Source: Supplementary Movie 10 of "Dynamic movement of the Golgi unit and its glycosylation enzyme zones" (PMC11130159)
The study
The authors tag glycosylation enzymes at their own genes by CRISPR/Cas9 knockin, so that they are seen at endogenous levels, and use super-resolution microscopy to ask where they lie in the Golgi and how they behave over time.

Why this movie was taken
It is one of several live recordings of single enzymes. A human Caco2 cell carries Halo-tagged XYLT2 (magenta), an enzyme of glycosaminoglycan synthesis, and expresses transfected mNeonGreen-golgin-84 (green), a golgin used to mark the rim of Golgi units. The on-screen label calls green both golgin84 and giantin; the construct is golgin-84. No drug treatment is mentioned. Imaging is 3D by SCLIM (spinning-disk super-resolution), one volume every 3 s; the printed clock runs from 0 to 3 min. One grid square is 1.51 µm. Single panel; a white rectangle in the opening view marks the region magnified in the paper's figure. The last frame is a closer, tilted view, so a change of viewpoint is not movement of the cell.

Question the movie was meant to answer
Where is XYLT2 relative to the golgin-84 signal, and does its distribution change over time, and if so how?

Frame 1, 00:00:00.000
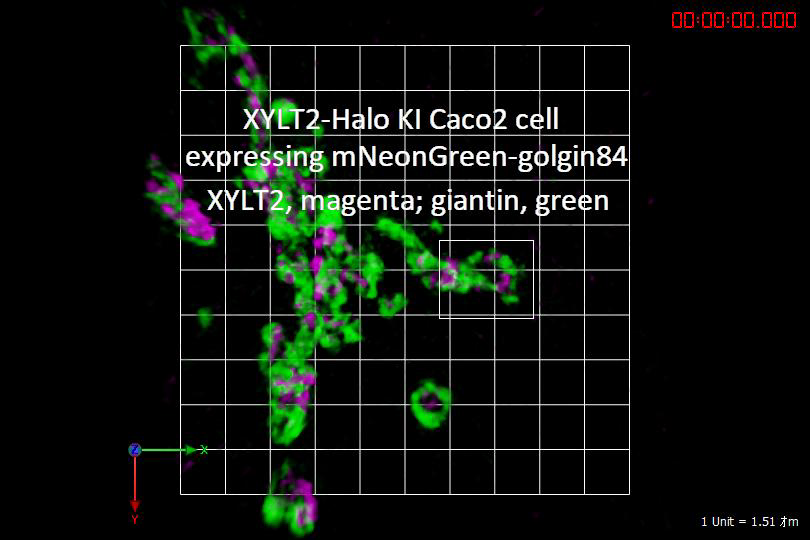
This Golgi is built of membrane cisternae through which cargo passes while resident enzymes modify it. From other work, XYLT2 adds xylose to serines of proteoglycan core proteins, the first step in building glycosaminoglycan chains, and golgin-84 is a coiled-coil tether on cisternal rims that helps capture COPI vesicles, the carriers thought to recycle enzymes between cisternae. XYLT2 is tagged at its own gene, so its signal reports native levels, whereas golgin-84 comes from a transfected construct. The recording asks whether an enzyme stays put within a Golgi unit or redistributes over seconds to minutes.

At the start, the Golgi forms a long, branching, ribbon-like assembly with several elements apparently separate from it. Golgin-84 outlines loops and curved edges, most clearly in an isolated ring about 1.3 µm across that encloses a small XYLT2 patch. Elsewhere XYLT2 lies in discrete patches inside or beside the golgin-84 outlines, with limited overlap, so it probably occupies zones of the cisternae distinct from the rim. The patches are uneven: one separate element carries a large XYLT2 mass edged by golgin-84, while other stretches have little. One time point cannot tell whether these zones are stable or exchanging enzyme.

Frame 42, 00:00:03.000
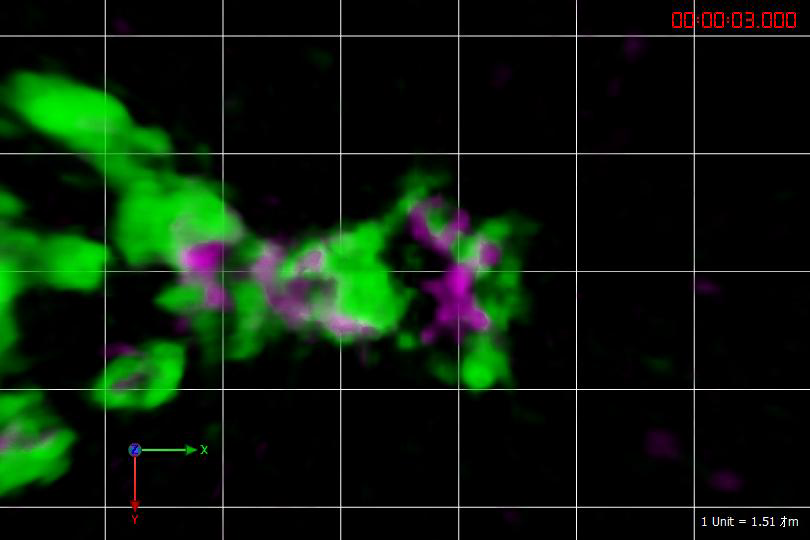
Golgi membranes and the XYLT2 they hold rearrange within a single 3 s volume interval in the stretch now magnified, so the enzyme zones are not rigidly fixed. At the far tip, XYLT2 began as two separate patches interrupted by golgin-84. It now forms an almost continuous, branched band nearly 2 µm long, still mostly inside the curved golgin-84 edge. Nearer the main ribbon, the XYLT2 cluster of the middle body spreads along the body, partly under golgin-84, while the neck patch, already present beneath golgin-84 at 0 s, grows and becomes exposed under a golgin-84 knob. Golgin-84 changes shape too: the thin strand along the lower side of the gap before the tip has broken into spots, and a bridge now spans its upper side.

In other work, Golgi enzymes diffuse quickly within continuous membrane, so lateral flow could probably cover such distances in seconds. Tilting or deformation of a unit could produce a similar change, and this one step shows neither fusion nor vesicle transport. XYLT2 remains partly distinct from golgin-84 as both shift, although golgin-84 hides some of it.

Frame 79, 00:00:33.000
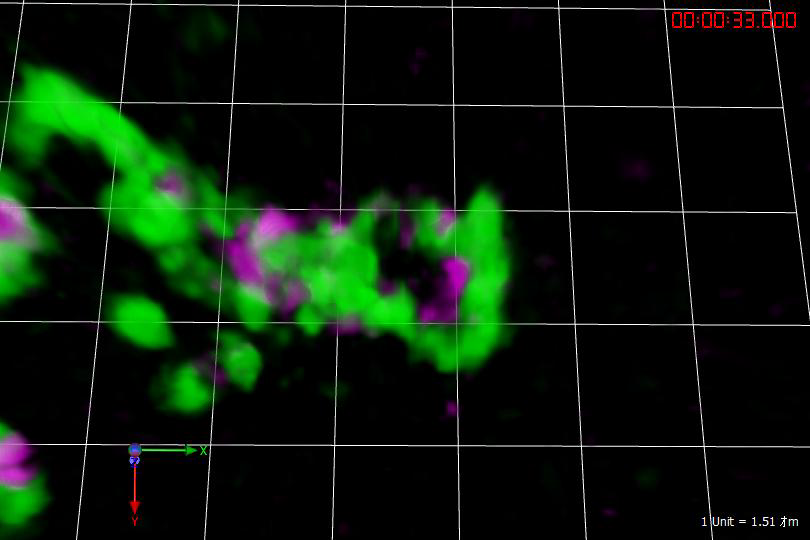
XYLT2 keeps redistributing among neighbouring Golgi units, while the stretch as a whole keeps its layout: a neck, a middle body and a looped tip. At 12 s XYLT2 is concentrated in the neck and the tip; by 30 s most of it lies in the middle body, joined to the neck patch by a slender XYLT2 bridge. Three seconds later that bridge is no longer clear, and the enzyme is gathered into a dense mass on the side of the body facing the ribbon, leaving smaller patches at the neck and tip. A thin XYLT2 strand also runs from the neck patch along the adjoining arm.

Such slender links suggest that enzyme moves through narrow membrane continuities between units, although unit rotation or short-range carriers could contribute. At the tip, golgin-84 now forms a thicker, nearly continuous wall around the loop, with XYLT2 along its inner face; the tilted view may exaggerate its continuity. The enzyme zones are therefore mobile but still largely separate from golgin-84.

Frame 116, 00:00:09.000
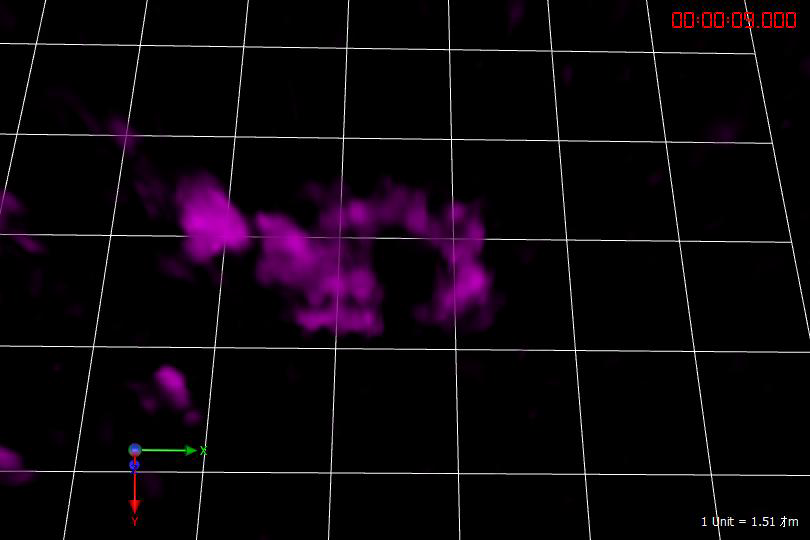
XYLT2 spreads through these Golgi units as a changing, partly connected network rather than as isolated patches. The clock has gone back to 9 s because the sequence is being replayed with golgin-84 hidden, so this is an earlier state and not a reversal by the cell. At 9 s a dense mass of enzyme fills the neck, separated by a narrow gap from a broad body patch, and an XYLT2 arch links the body to the tip. By 33 s the neck has shrunk to a small patch trailing a thin strand about 1.5 µm along the arm, while XYLT2 concentrates on the ribbon-facing side of the body.

This shift fits lateral flow from neck to body, though membrane rotation remains possible and no single carrier can be followed. One correction: XYLT2 alone at 33 s reveals dimmer enzyme in the body and around the loop that golgin-84 masked in the overlay, so the earlier notes probably overstated how separate the two proteins are.

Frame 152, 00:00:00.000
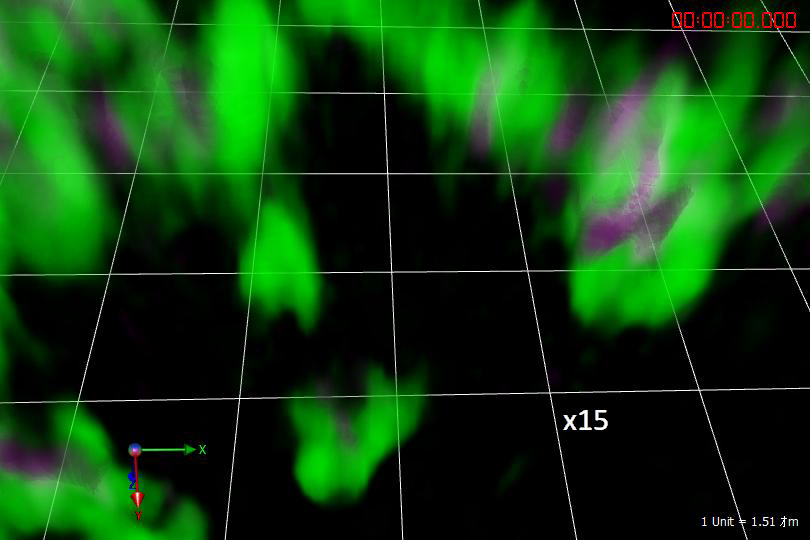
XYLT2 shifts between compact and spread-out states inside these Golgi units. In the remaining replay, between 9 and 33 s, enzyme strands repeatedly cross the gap between the body and the tip loop: a thin strand along its lower side at 12 s, a thick mass reaching in from the tip at 18 s, and a broad mesh at 24 s. At 27 s this becomes a compact spot, roughly half a micrometre across, while the neck mass shrinks to a small patch. The spot could be a carrier, a tubule seen end-on or the remnant of a broken bridge. Its path cannot be followed, so flow through bridges remains plausible but need not be the whole explanation.

The clock then returns to zero, so the oblique view shows the starting architecture and no new cellular change. The middle body holds XYLT2 as a branched band bordered by thick golgin-84, with pale overlap along part of it. A small neighbouring unit forms a golgin-84 cup around a faint enzyme streak. This supports XYLT2 lying inside a golgin-84-rich rim, with partial mixing, although axial blur stretches the units and inflates overlap.

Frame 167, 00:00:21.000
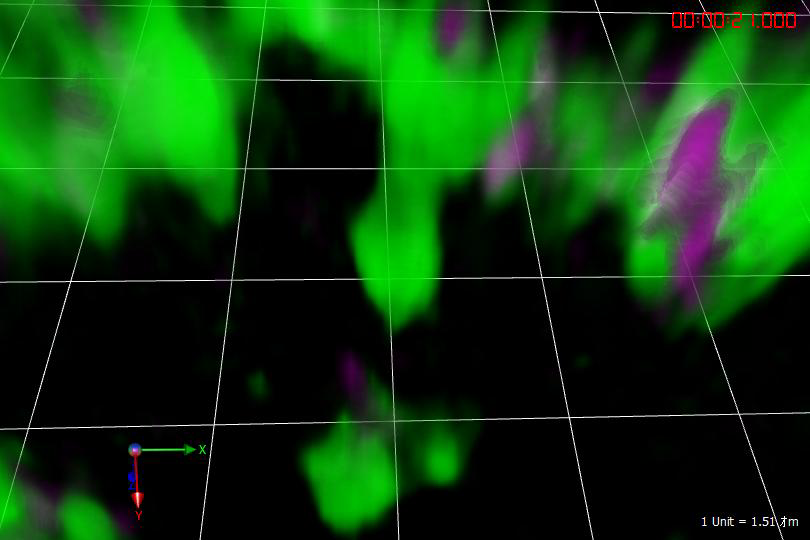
A small golgin-84-rich Golgi unit leaves one ribbon arm, crosses the gap and attaches to the neighbouring arm, so whole units change partners as well as exchanging enzyme. From 0 to 15 s it hangs just off its original arm by weak golgin-84 links, shifting only slightly. At 18 s it sits midway between the two arms, with a faint strand still trailing to the original one. At 21 s it is joined to the arm across the gap. It covers roughly 0.6 µm in each of these two 3 s steps, a move that is probably motor-driven or a recoil as the trailing tether gave way. The midway position makes retraction of one unit and outgrowth of another unlikely, but touching cannot be told from membrane fusion. The unit carries little visible XYLT2, apart from a faint patch at 6 s.

XYLT2 in the large unit goes from a branched band to edge patches, then small spots, then a dense streak between golgin-84 walls. Below, the golgin-84 cup becomes a compact body with a side lobe, and an XYLT2 streak extends beyond its rim. Such rearrangements suggest enzyme flow combined with reshaping and changing contacts of the units themselves.

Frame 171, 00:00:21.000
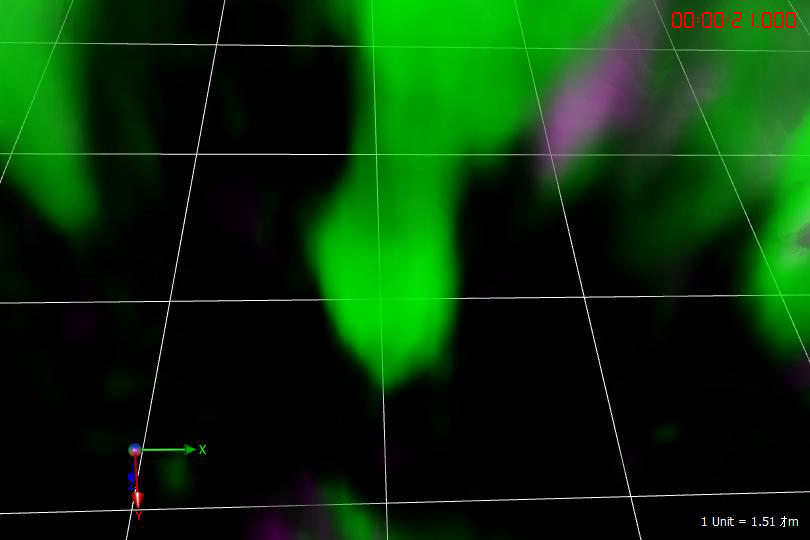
The Golgi does not change here: the clock stays at 21 s while the view moves in on the small golgin-84-rich unit now joined to its new arm, so the shrinking and disappearance of its neighbours is not cellular movement.

The closer look shows the unit, about 1 µm wide, meeting the arm through a broad golgin-84 neck with no visible gap. That fits membrane continuity or tight tethering, although axial blur could merge two units that merely overlap in depth. Toward the original arm there are only wisps of signal barely above background, so the faint strand that still trailed there at 18 s is gone or too thin to see, and no clear tubule links the two arms at this moment.

The unit still shows almost no XYLT2, while a pale XYLT2 streak lies along the arm's flank, partly mixed with golgin-84. If the two are continuous, the enzyme has not visibly spread into the unit; it may be excluded from this golgin-84-rich membrane, or the contact may be too recent.

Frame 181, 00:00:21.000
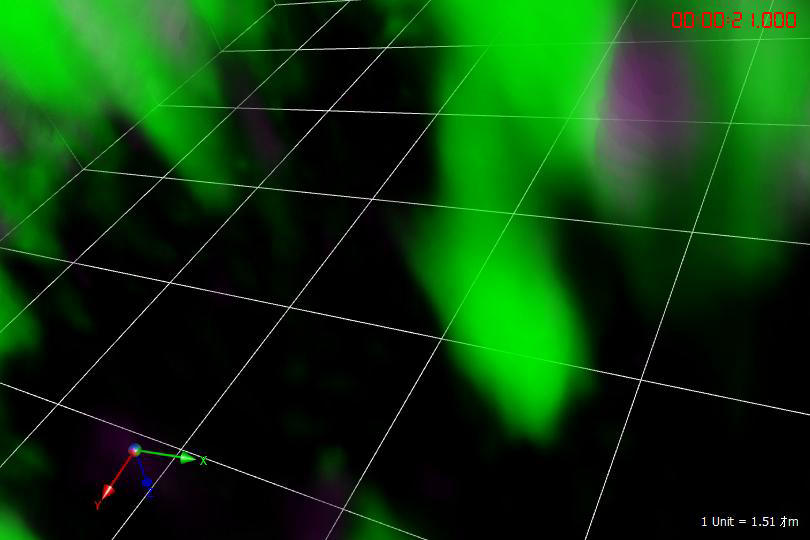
The Golgi is held at one instant, 21 s, while the view swings around the small golgin-84-rich unit, so its apparent lean and drift are not cellular movement. The new angle still helps: the unit stays joined to the arm by an unbroken golgin-84 neck throughout the turn. A chance overlap along one line of sight is therefore less likely, favouring real contact, although axial blur could still bridge a small gap and fusion cannot be told from tight tethering. The neck is dimmer than the unit's body, probably because it is thinner or carries less golgin-84. No clear tubule appears across the gap between the arms.

XYLT2 remains essentially absent from the unit. The XYLT2 streak on the arm's flank now looks like a broader oval, so it is probably a flattened enzyme zone seen more face-on. It lies between golgin-84-rich walls and mixes with golgin-84 mainly at its edge, consistent with enzyme held inside a golgin-84-rich rim.

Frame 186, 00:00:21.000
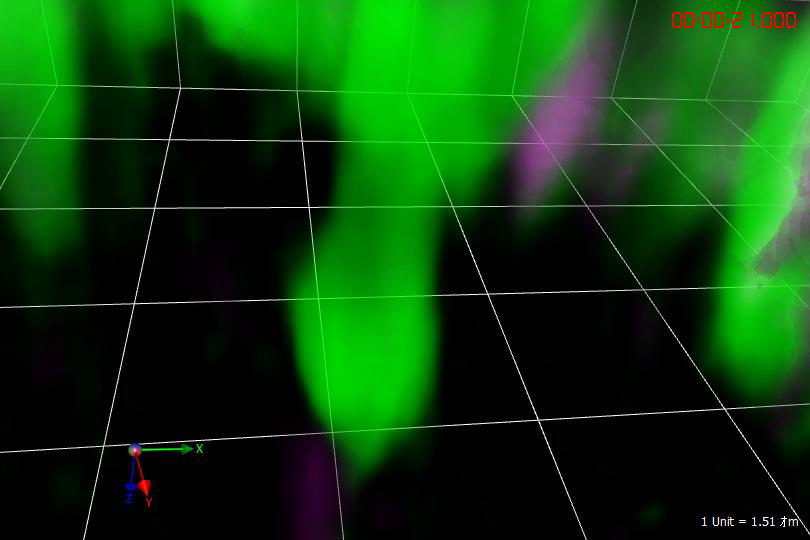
The Golgi is still held at 21 s, so the unit's apparent swing toward upright is the view turning, not membrane movement. From this side, XYLT2 on the arm's flank narrows from a broad oval to a slanted streak, as expected if the enzyme fills a flattened zone, probably part of a cisterna, now seen closer to edge-on. The streak touches golgin-84 along its upper border but is separated by a dark gap from the neck of the small unit, which still shows almost no XYLT2. A faint XYLT2 patch near the unit's tip shifts relative to it during the turn, so it probably lies at another depth and is not enzyme leaving the unit.

The golgin-84 neck remains unbroken, dimmer than the body. But the depth axis now runs nearly along it on screen, so axial blur could fill a gap; the earlier note overstated how strongly the turn favours real contact.

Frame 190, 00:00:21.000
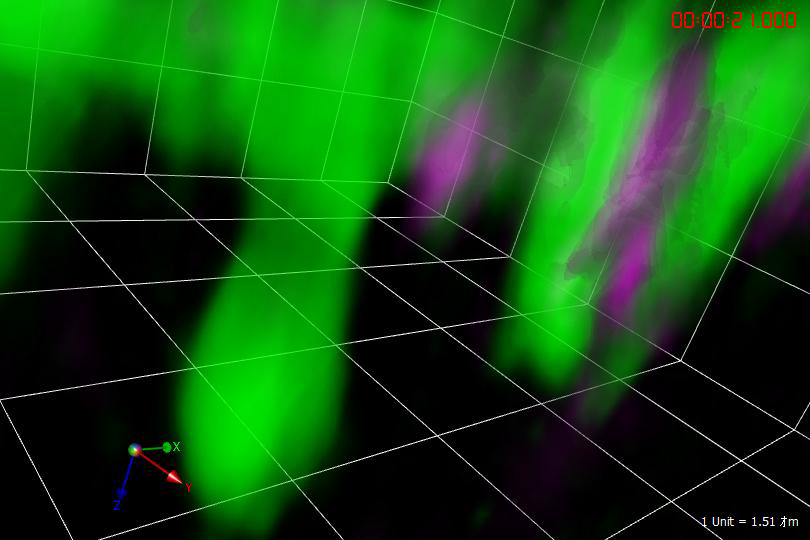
The Golgi is still held at 21 s, and the turning view now brings in a neighbouring unit, probably the large one described earlier, that shows how XYLT2 sits relative to golgin-84. A dense XYLT2 band runs between two golgin-84 walls, with mixing strongest along its border with the nearer wall. This fits enzyme in the interior of a cisternal unit whose rim carries golgin-84, and contrasts with the small unit, which has golgin-84 but almost no XYLT2. Neighbouring units thus differ in enzyme content at the same instant. The jagged grey patches across the band look like rendering breaks, so its apparent interruption there need not be a membrane gap.

The faint XYLT2 patch swings from one side of the small unit's tip to well clear of it, confirming that it is separate. One correction: the XYLT2 streaks run nearly parallel to the depth axis, so axial blur may explain much of their length, weakening the flattened-cisterna reading.

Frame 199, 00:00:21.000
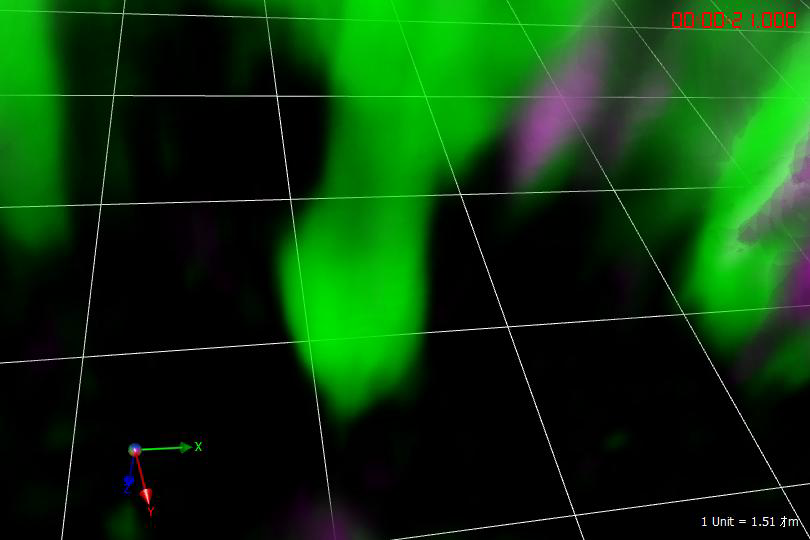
The Golgi is still held at 21 s, so the small golgin-84-rich unit's change from a long club to a shorter, rounder body is not contraction. It shortens as the depth axis becomes foreshortened, which supports axial blur as the source of much of its earlier length. The neck stays unbroken and dimmer than the body even though less of that blur now lies along it. This modestly restores the case for real contact with the arm, but cannot tell membrane fusion from close tethering.

XYLT2 is still almost undetectable in the unit. The XYLT2 streak on the arm's flank sits against golgin-84 with pale mixing along the border, and a fainter enzyme patch now separates from it, so this zone is probably at least two patches. In the large neighbour, XYLT2 stays between golgin-84 walls until it leaves the view, so its enzyme-rich interior holds from several angles, whereas the small unit looks enzyme-poor from all of them.

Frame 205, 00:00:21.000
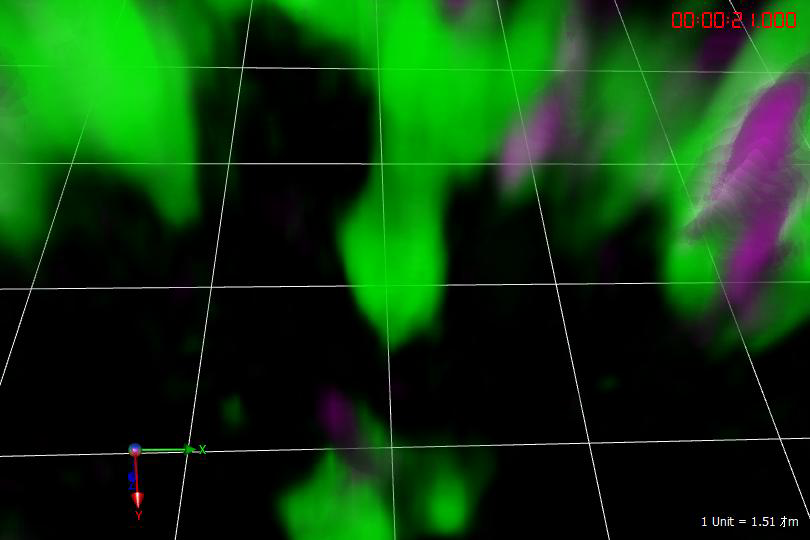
The Golgi is still held at 21 s, and the view turns and draws back, so the small golgin-84-rich unit's apparent shrinkage and its neighbours' approach are not cellular movement. The wider view puts the unit back in context. Another golgin-84-rich arm, probably the one it earlier hung from, ends in a blunt taper roughly 1 µm away. The gap between them holds only wisps near background, so any connecting tubule would have to be very thin or poor in golgin-84.

XYLT2 is unevenly shared among these neighbours. A dense band lies between golgin-84 walls in the large unit, a smaller patch lies along the arm's flank, and the small unit stays nearly empty. Below it, an XYLT2 patch projects past the edge of a compact golgin-84 body with a side lobe, matching the streak noted when the clock reached 21 s. This is probably the faint patch seen earlier near the small unit's tip, which would make it enzyme of that lower unit rather than an isolated carrier.

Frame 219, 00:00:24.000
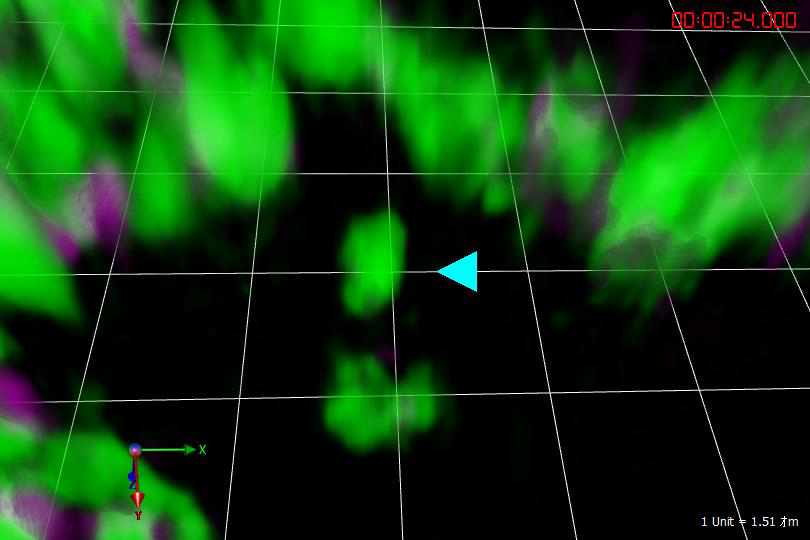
The small golgin-84-rich Golgi unit separates from the arm within one 3 s interval, so its contact was transient. With the clock still at 21 s its neck is intact; at 24 s the unit stands alone, roughly 0.6 µm from the arm and about half a micrometre from the lower golgin-84 body. It has shifted only slightly, away from the arm, whereas the neck is gone and the arm's lower edge has drawn back. Probably a thin membrane neck was severed or tethers let go as the arm pulled away. Clean separation favours a weak link over a broad fused junction, but cannot settle which. The unit gained no visible XYLT2 during the contact, giving no sign of enzyme transfer.

Elsewhere, the large neighbour's dense XYLT2 band has nearly vanished, leaving mostly golgin-84, although jagged rendering there may hide some enzyme. Beyond the original arm, one broad XYLT2 zone is replaced by smaller patches, and the lower golgin-84 body opens into a notched ring as its XYLT2 streak fades to a speck. The enzyme-rich interior seen at 21 s was therefore a momentary state, consistent with rapid flow or unit rotation.

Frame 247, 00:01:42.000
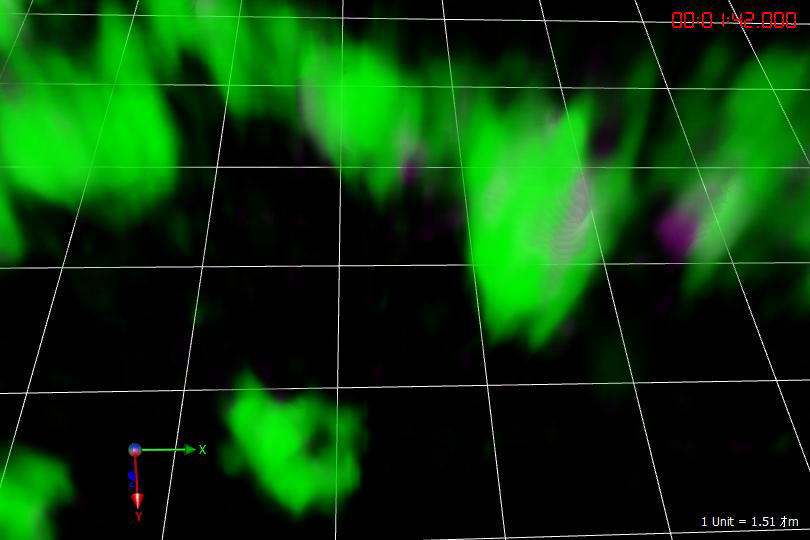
The small golgin-84-rich unit, freed from the arm, touches the lower golgin-84 body, lets go, touches again and then merges with it, so Golgi units here repeatedly attach and detach before joining. A first contact at 27–30 s is lost at 33–36 s, when a gap of about 0.2–0.3 µm opens. From 39 s the contact lasts. A waist marks the junction until about 1:06, the pair has one outline by about 1:12, and it keeps reshaping: a closed ring at 1:36, an open cup at 1:39 and a notched, ring-like body about 1.3 µm across at 1:42. Loss of the waist and the shared reshaping favour membrane fusion, preceded by reversible tethering. Without separate labels or a content-mixing test, tight stacking remains possible.

XYLT2 enters the joined body, though only briefly. Thin enzyme streaks lie along the junction from about 1:00. At 1:12 a dense patch mixes with golgin-84 there, and at 1:15 XYLT2 extends into the half formed by the small unit, which had been nearly empty. A bright mixed patch returns at 1:24–1:30 and is faint by 1:33. Flow through joined membrane is likely, though carriers or rotation could contribute. In the large neighbour, XYLT2 forms a dense mass at one flank at 42 s, a branched streak between golgin-84 walls at 1:18 and a band at 1:42, so the enclosed state recurs.

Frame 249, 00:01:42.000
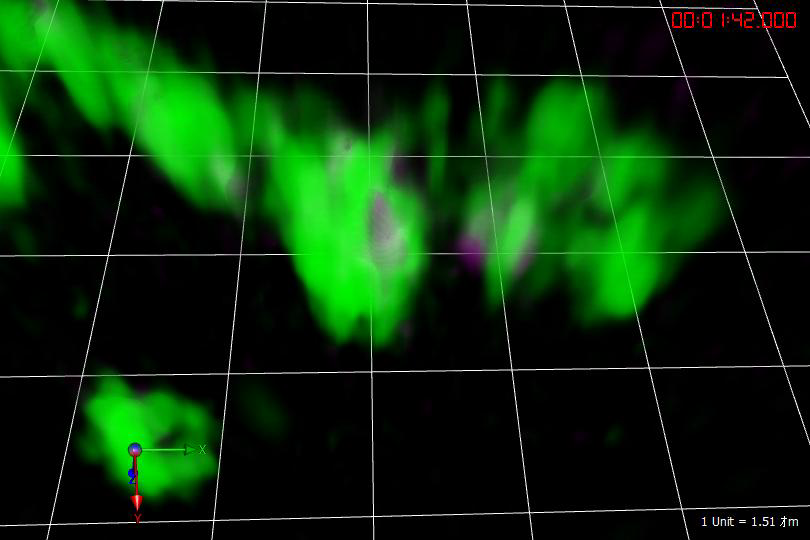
The Golgi is held at 1:42 while the view turns and slides toward the far side of the large unit, so the apparent drift of the merged body and its neighbours is not membrane movement.

The new angle supports XYLT2 being enclosed in the large unit. Its band now appears as an oval pocket with golgin-84 on both sides, grading into a paler, mixed zone toward its lower end. Fine contour lines there are rendering breaks, so the pocket's exact edges are unreliable. A fainter XYLT2 patch beside the unit slips partly behind the golgin-84 wall, so it lies outside this pocket, probably at another depth.

The next unit along is arranged differently: XYLT2 flanks a golgin-84 streak, with a compact patch on one side and a thinner strip on the other. Enzyme inside a golgin-84 rim is therefore not universal here, unless this is a rim seen side-on. The merged body remains one notched ring with no waist, and with little XYLT2.

